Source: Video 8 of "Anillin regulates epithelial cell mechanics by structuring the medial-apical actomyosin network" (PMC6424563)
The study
The authors change the level of anillin, an actomyosin-binding protein, in the surface epithelium of live gastrula-stage Xenopus laevis embryos and test cell and tissue mechanics, partly by cutting with a laser.

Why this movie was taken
To test what jasplakinolide, a drug that stabilises F-actin, does to the response to a cut in a cell–cell junction. Left panel: embryo in vehicle (EtOH). Right panel: embryo incubated for 1 h in 20 µM jasplakinolide (in EtOH). A two-photon laser cuts the middle of one junction between two cells at time 0 (cut region 0.36 × 4 µm). Single-plane confocal, greyscale. The caption names the F-actin probe Lifeact-RFP, but the matching figure uses E-cadherin-3xGFP, a junction marker, and the frames show cell outlines; the marker is therefore uncertain. Printed clock: -9.1 s to 86.6 s. The left panel is blank in the last frame, possibly because that recording is shorter. Scale bar 10 µm.

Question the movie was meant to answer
How do the cut junction, its end vertices and the neighbouring cells behave after the cut, and does this differ between the two panels?

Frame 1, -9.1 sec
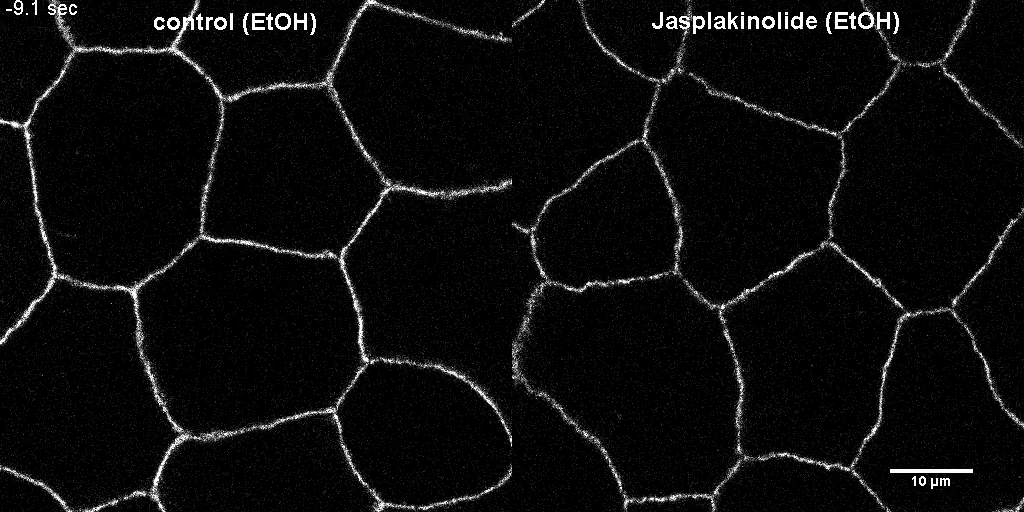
The surface epithelium of the frog gastrula is a closed sheet of polygonal cells, here roughly 15–25 µm across, that seals the embryo while the tissue beneath it moves. Neighbouring cells adhere through E-cadherin, whose catenin partners couple each junction to F-actin and myosin II. From other work, actomyosin running along junctions and across the apical cortex pulls on the vertices where cells meet, and anillin helps organise this contractile network.

Cutting one junction removes its share of the load, so its end vertices should move apart. Their initial speed is taken to scale with the tension before the cut (PMC10366990), divided by viscous drag; later movement reflects how the surrounding network yields or contracts. Jasplakinolide stabilises filaments and slows turnover, which could stiffen the cortex, alter its contractility, or both. In another embryo of this study it bundled F-actin across the apical surface within several minutes.

Nine seconds before the cut, both sheets are intact: unbroken outlines meet mostly at three-cell vertices, as expected if forces there are balanced. Many control junctions are straight or smoothly bowed, whereas several treated ones look more irregular, perhaps because line tension is lower or membrane is in excess, though shape alone cannot measure tension. The apical surfaces are almost dark, with none of the haze or bundles that Lifeact shows in this tissue, so the marker is very probably E-cadherin and actin itself is unseen.

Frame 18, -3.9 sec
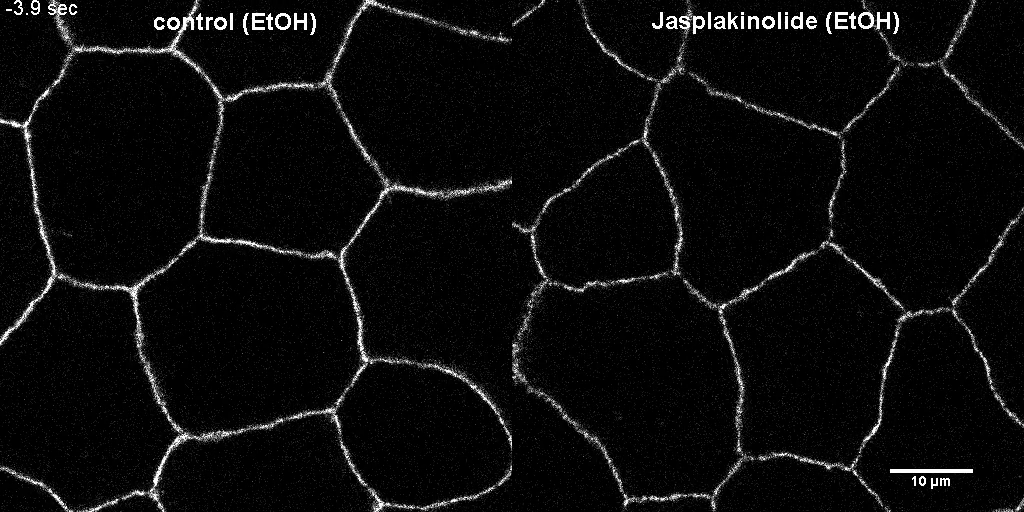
Both epithelia hold steady over these five seconds: vertices stay in place, no junction shortens, lengthens or breaks, and the wavy treated junctions keep their individual kinks. The sheets are therefore close to mechanical balance on this timescale, with pulls at each vertex roughly cancelling.

That stillness does not mean the junctions are slack. A balanced network can carry high or low tension and look the same, which is why a cut is needed to reveal it. It does provide a baseline: vertex movement within seconds of the cut can be attributed to the cut rather than to ongoing cell rearrangement or tissue drift.

The persistence of the kinks in the treated sheet suggests that they are settled features of those junctions rather than rapid fluctuations, perhaps held by stabilised cortical actin, although control junctions are equally static here, so the drug need not be the cause.

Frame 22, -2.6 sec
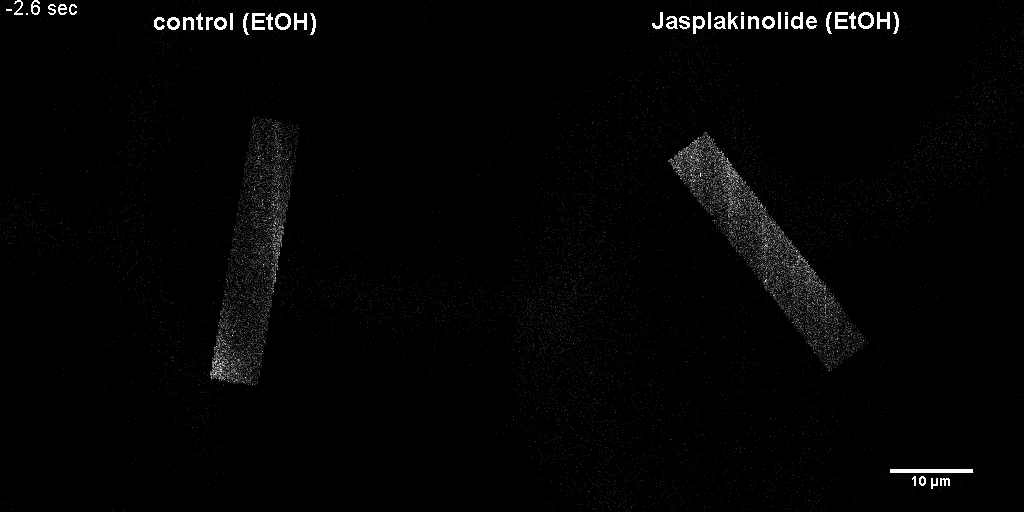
Both epithelia are now most likely being cut, or aimed at just before the cut, by the two-photon laser. The cell outlines vanish because the microscope has switched to the laser's own scan, leaving one bright strip and only faint, broad traces that may be magnified junctions, so this is not loss of junctions. In each sheet the strip runs nearly at right angles to the target junction. By the printed bar it would be over 30 µm long, against a stated cut of 4 µm, so it is probably shown greatly enlarged and says nothing about how far the cut reaches into the cells. The clock still reads -2.6 s, so time 0 may mark the first image after the cut.

Two-photon absorption is confined to the focal spot, so the pulse should destroy junctional actomyosin and adhesion locally while sparing most of the surrounding cortex. Any tension the target junction carried would then become unbalanced at its end vertices, with movement limited by cortical and cytoplasmic drag. No recoil or severed junction is visible here, so whether jasplakinolide alters the response remains open.

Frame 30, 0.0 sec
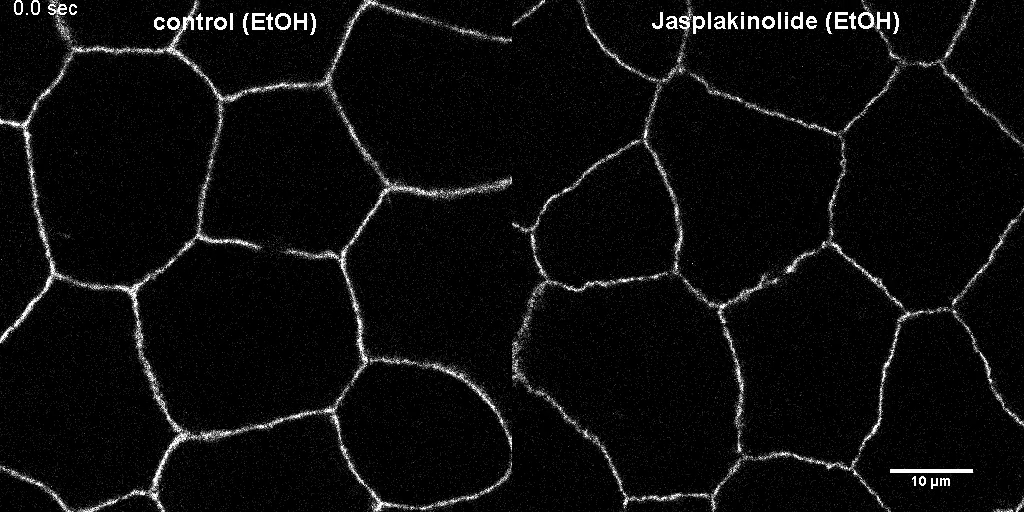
The laser has damaged the target junction in each epithelium while leaving the surrounding network intact, so time 0 is the first view after the cut. In the control, the junction has a gap of roughly 3 µm midway between its vertices. Its two remaining arms are still nearly in line and attached at their vertices. The treated junction has a narrower, fainter break of about 1 µm, with ragged, kinked edges and a small spur. These could be loose junctional membrane or cortex, or irregularity already present before the cut.

Lost signal alone could be bleaching, so separation of the vertices is the better test of severed mechanical continuity. The control vertices are already about 0.3 µm further apart than before the cut, well above their earlier jitter, so that junction was carrying tension. The treated pair has moved by less than 0.1 µm. Nearly four seconds were unseen, so a quick small recoil cannot be told from a steady creep. The difference in gap appearance could reflect cut efficiency as much as tension. Neighbouring junctions stay continuous and no cell has collapsed, which fits local damage rather than a gross wound.

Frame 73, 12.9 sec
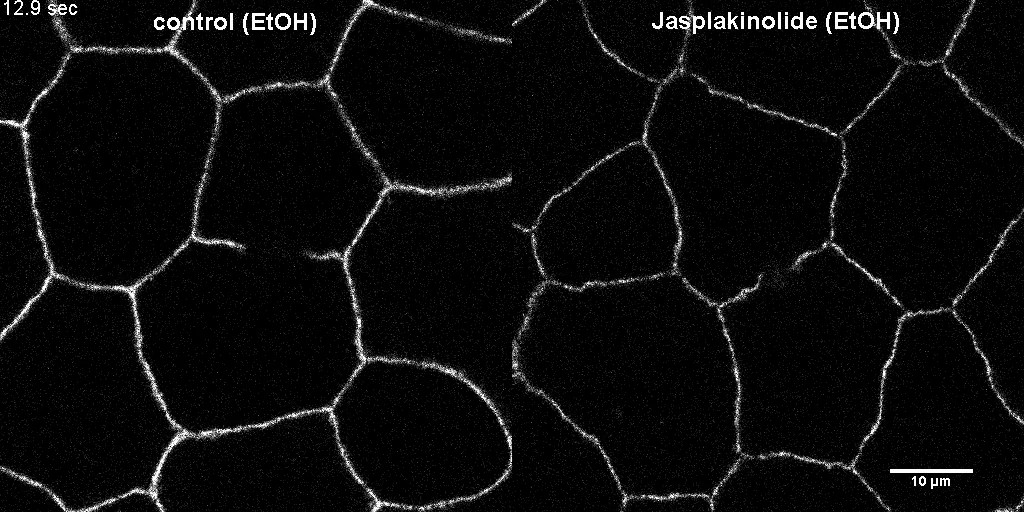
The control junction was under tension and is still yielding. Its end vertices have crept about 1 µm further apart in 13 seconds, at roughly 0.07 µm/s and slightly faster in the second half, as the surrounding actomyosin pulls against drag. Its gap has widened steadily from about 3 to 8 µm, far more than the vertices have moved, so most of the opening comes from shortening of the two arms. They are probably retracting toward their vertices by elastic recoil or myosin contraction, though marker loss or dipping of the cut ends below the focal plane could contribute. Bleaching alone would explain neither the widening nor the vertex movement.

In the treated sheet, the vertices do not separate measurably, yet the ragged gap widens steadily from about 1 to 3.5 µm, with hazy signal still in it. The cut arms therefore draw back without their vertices following. This fits vertices held by a stiffer or better-braced cortex; lower junctional tension or a less complete cut could also contribute. Neighbouring junctions stay connected in both sheets, so the response remains local.

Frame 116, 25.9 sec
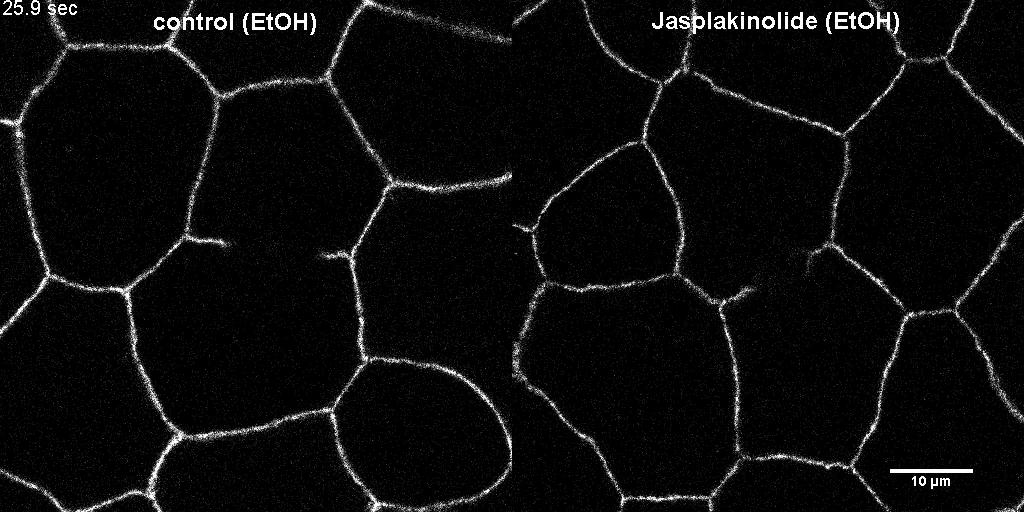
The control epithelium yields faster than before. Its end vertices separate by about 1.6 µm in 13 seconds, up from about 1 µm in the previous 13, while the gap grows from about 8 to 11.5 µm, so vertex movement and shortening of the arms contribute comparably. A cut spring in a viscous medium would slow down with time, so the rising speed suggests that remaining links across the cut are giving way, or that surrounding cells are actively contracting. The next vertices outward also shift away from the cut, but less, and the two flanking cells begin to lengthen across it by nearly 1 µm in all. Adherent junctions are therefore passing the lost load into neighbouring cells without breaking.

The treated vertices still show no separation; if anything they draw about 0.2 µm closer. Its gap nonetheless keeps widening, from about 3.5 to over 6 µm by 23 s. About 1 µm more appears as the dimmed sheet suddenly brightens, probably through refocusing, and one arm now ends in a hook. Several junctions now look smoother, so the earlier kinks may have been partly specific to the focal plane rather than settled features. Retracting arms between stationary vertices fit a stiffened or braced cortex better than an uncut junction, although low tension remains possible.

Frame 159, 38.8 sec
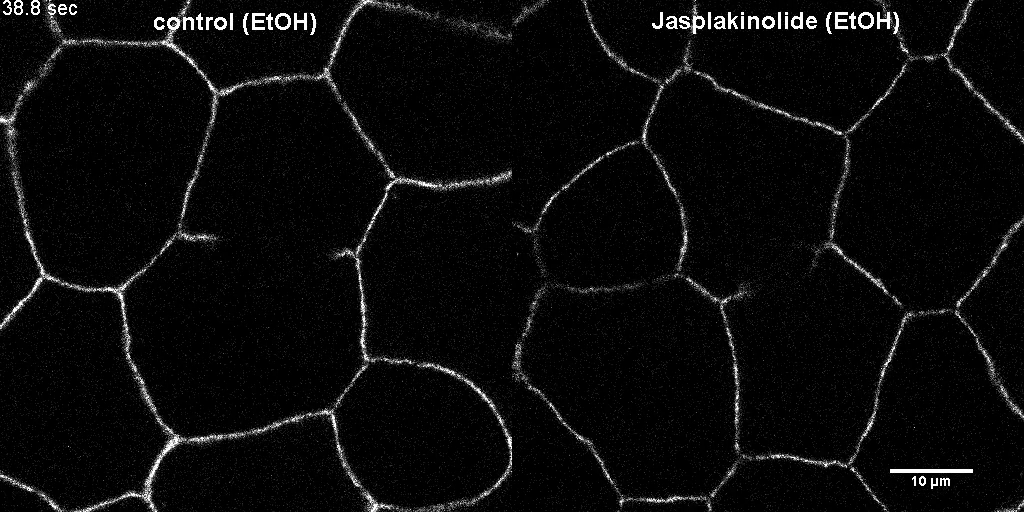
The control epithelium keeps opening at a nearly steady pace. Its end vertices separate by another 1.5 µm, while the gap widens from about 11.5 to 14.5 µm, so vertex movement and shortening of the arms contribute about equally. The cell at one end of the cut is displaced almost bodily: its far-side vertices shift outward about as much as its cut-side vertex, with little change in width. It is therefore being carried away from the cut rather than simply compressed, probably pulled by tensed neighbours beyond it. The two flanking cells continue to lengthen across the cut, so yielding is not only along the severed junction. Passive relaxation should slow over 39 s, but the vertices are still moving faster than in the first 13 s; another control embryo in this study also shows no slowing. Continuing contraction or progressive failure of remaining links is therefore likely.

The treated end vertices are about 15 µm apart, roughly 0.5 µm closer than before the cut. Its arms have nevertheless shortened by at least as much as the control's, about 9 against 7 µm in all, though fading of the stumps inflates the treated value. The treated junction thus seems to have been severed; what differs is that its vertices do not follow. A stiffened cortex, a second load path across the apical surface and lower network tension remain possible.

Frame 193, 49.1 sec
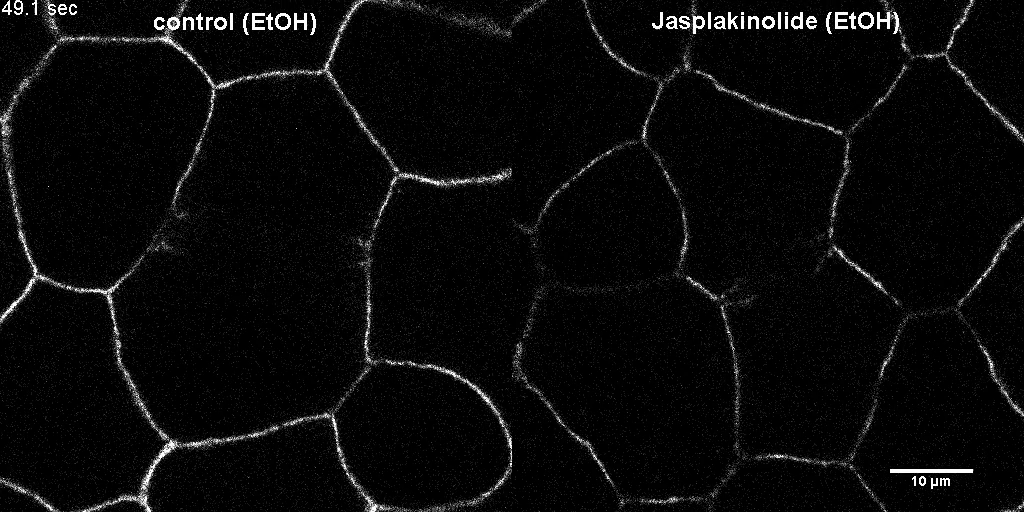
End vertices are giving way in both sheets: the failure that began mid-junction has now reached the borders of the end cells. In the control, one stump frays and forks from about 43 s and the other by 45 s. By 49 s the forks have parted by about 4–5 µm at one end and 2–3 µm at the other, with only faint marker between them. The two flanking cells have probably lost what remained of their shared junction and are peeling away along the end cells, as tension pulls across the cut as well as along it. Nearby junctions stay sharp, which argues against a general focus shift, though the fork could be dipping locally. The end cells' facing borders separate by another 3.5 µm, most of it after forking begins, and the next vertices outward spread by about 2 µm.

Both treated stumps also split at about 44 s, into two strands several micrometres long. By 49 s these strands meet the end-cell borders about 1 µm apart at one end and 2 µm at the other. The treated contact therefore starts to fail when the control does, although its end-cell borders are still only about 15.5 µm apart and the vertices around it hold. The drug-treated tissue is probably transmitting less pull or resisting its spread, rather than protecting the vertex itself.

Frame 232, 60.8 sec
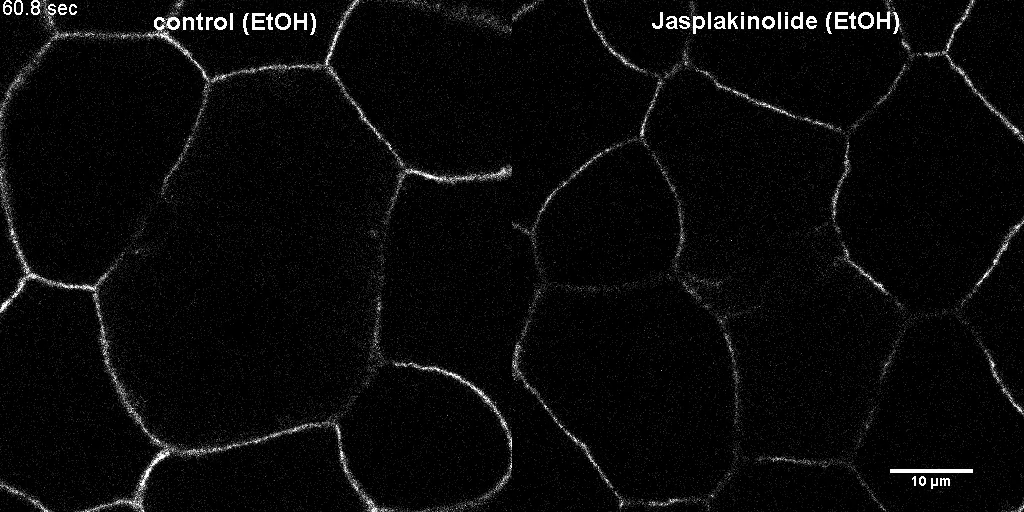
The control tear keeps widening, but less quickly as it grows. The end cells' cut-facing borders separate by another 4 µm in under 12 s, at about 0.4 µm/s at first and about 0.25 µm/s toward the end, as expected if stored tension is running down or drag is rising. At one end the fork grows from about 4–5 to 7 µm, crossed only by a faint, straightening edge, probably the end cell's own cortex with little junction left on it. The flanking cells' far borders move outward by nearly 2 µm in all, so tension pulls across the cut as well as along it. One nearby vertex dims, perhaps because the sheet is bending out of focus.

The treated forks also widen, and from about 56 s the end-cell borders part, adding about 2 µm to reach nearly 18 µm. One fork opens abruptly between 58 and 61 s to about 7 µm, as one flanking cell's strand slips back almost to the next vertex along the end cell; the other reaches about 4 µm. That adjacent vertex starts to shift outward, while most others barely move. Some tension must therefore remain, held back while the end vertices were intact. Local failure ahead of wider yielding leans toward a stiffer, stabilised cortex, though lower tension could still contribute.

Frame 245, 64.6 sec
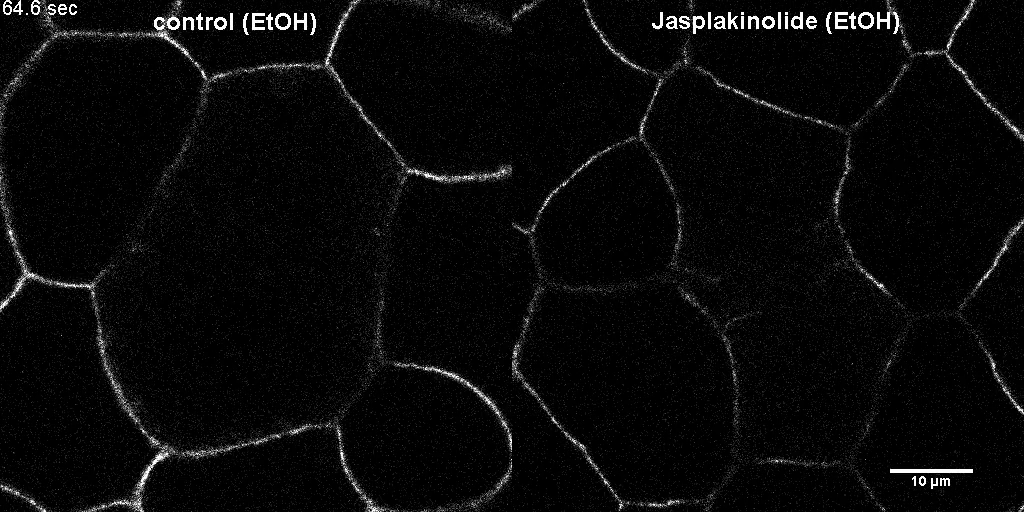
The control tear is slowing: its end cells' facing borders gain only about 0.5 µm in 4 s, reaching nearly 30 µm, and the outer vertices shift only slightly. At one end, the hooked tip of a flanking cell's contact, still distinct at 63.4 s, blurs away by 64.6 s, leaving that part of the end cell's border faint and nearly smooth. The other flanking cell's remnant on the same border stays visible as a small knot, and the opposite border keeps a small residual kink. A local attachment may have let go, but the adjoining border dims and blurs too, so one image cannot separate this from tilting out of focus.

The treated sheet is now the one opening faster, by about 1.3 µm to 19 µm, with its forks at about 8 and 5 µm. At one end the upper strand now meets the border of the next neighbour, just beyond the adjacent three-cell vertex, so the opening appears to face a second cell there. That vertex is drawn outward by almost 1 µm, while the rest of the network barely moves. Peeling is therefore beginning to reach past the original end cell, though with less displacement of the sheet than in the control, consistent with a stiffened cortex or lower tension.

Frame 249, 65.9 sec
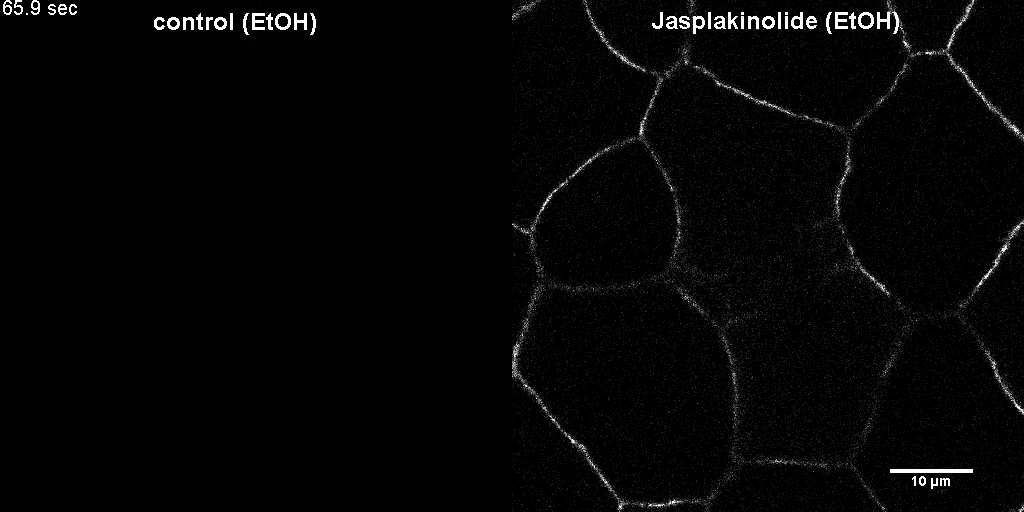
The control comparison ends here. Every junction, and even the detector noise, vanishes within one 1.3 s frame, which means the recording stopped rather than the sheet collapsing. The control was last seen with its end cells' cut-facing borders roughly 30 µm apart, so whether that tissue would have gone on opening, reached a new balance or begun to repair is unknown.

The treated sheet barely changes over this interval. Its end cells' cut-facing borders remain about 19 µm apart at their midpoints, the outer vertices hold, and both ends stay forked, by about 8–9 µm at one end and 6 µm at the other. Faint strands still project from the fork tips into the opening, probably remnants of junction or cortex from the flanking cells' lost contact. Their persistence fits slow dismantling of stabilised actin, but a single interval cannot show that. Later treated frames have no simultaneous control.

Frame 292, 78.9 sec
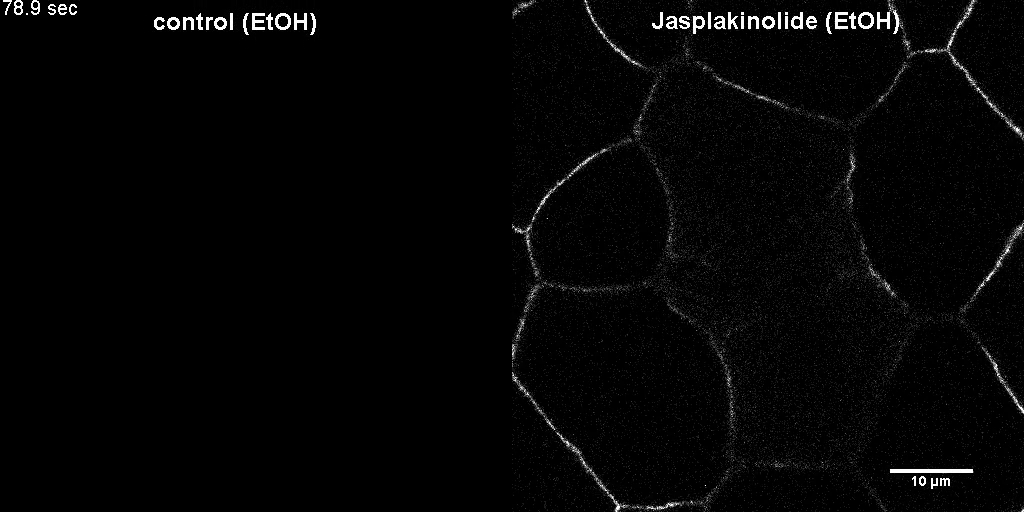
The jasplakinolide-treated sheet is still opening, with no control left for comparison. The end cells' cut-facing borders part by about 3 µm, to nearly 23 µm, at a steady 0.25 µm/s or so, similar to the control's rate after its own vertices split. The forks widen to about 11 µm as each flanking cell's contact remnant slides along its neighbours' borders. At one end, one remnant has moved clearly past the adjacent three-cell vertex onto the next cell, and that vertex is drawn outward by about 2 µm. The wispy strands move with these remnants rather than vanishing, so peeling, not just marker loss, continues.

The pull now reaches the network: the far side of one end cell shifts outward by about 0.5 µm, and the flanking cells lengthen across the opening by nearly 1 µm. The other end cell mainly flattens its bulging border. Jasplakinolide therefore seems to delay and limit yielding rather than block it.

Diffuse signal rises across the flanking cells as their borders dim, while outer junctions stay bright. Their apical cortex has probably tilted or sunk into the focal plane, although released marker is possible. Either argues against an empty hole.

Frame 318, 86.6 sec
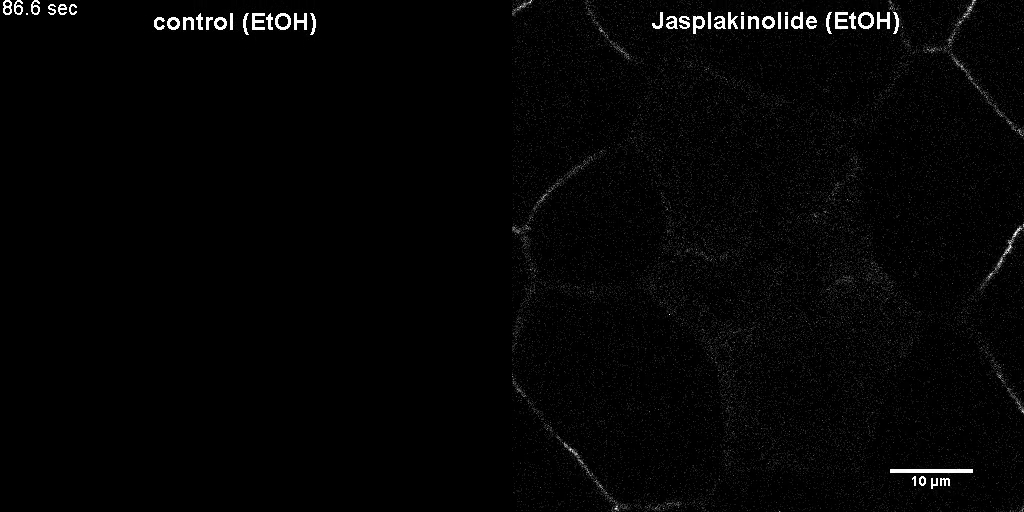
The treated epithelium keeps opening while it can still be followed: its end cells' borders part from nearly 23 to 24 µm by 82.8 s, at about the same pace as before. Abruptly, between 82.8 and 84.0 s, borders dim across the sheet, most around the cut, while short curved strands sharpen inside the opening. The focal plane has probably shifted through a sheet bent around the damage; bleaching or sudden junction loss would not sharpen new edges. Any further movement of the borders cannot be judged after this.

The strands run several micrometres inward from the fork tips, two on each side, and are probably the flanking cells' separated contact edges at another depth. The wispy remnants were therefore partly out-of-plane views, and my earlier peeling distances may misstate how far those cells had detached.

No bright contractile ring or closure appears, although E-cadherin would hardly show one. Overall, the treated vertices split when the control's did but parted later and less, even though the cut arms had drawn back. That fits a stiffer, stabilised cortex, but lower tension or a less complete cut cannot be excluded from one embryo per condition.

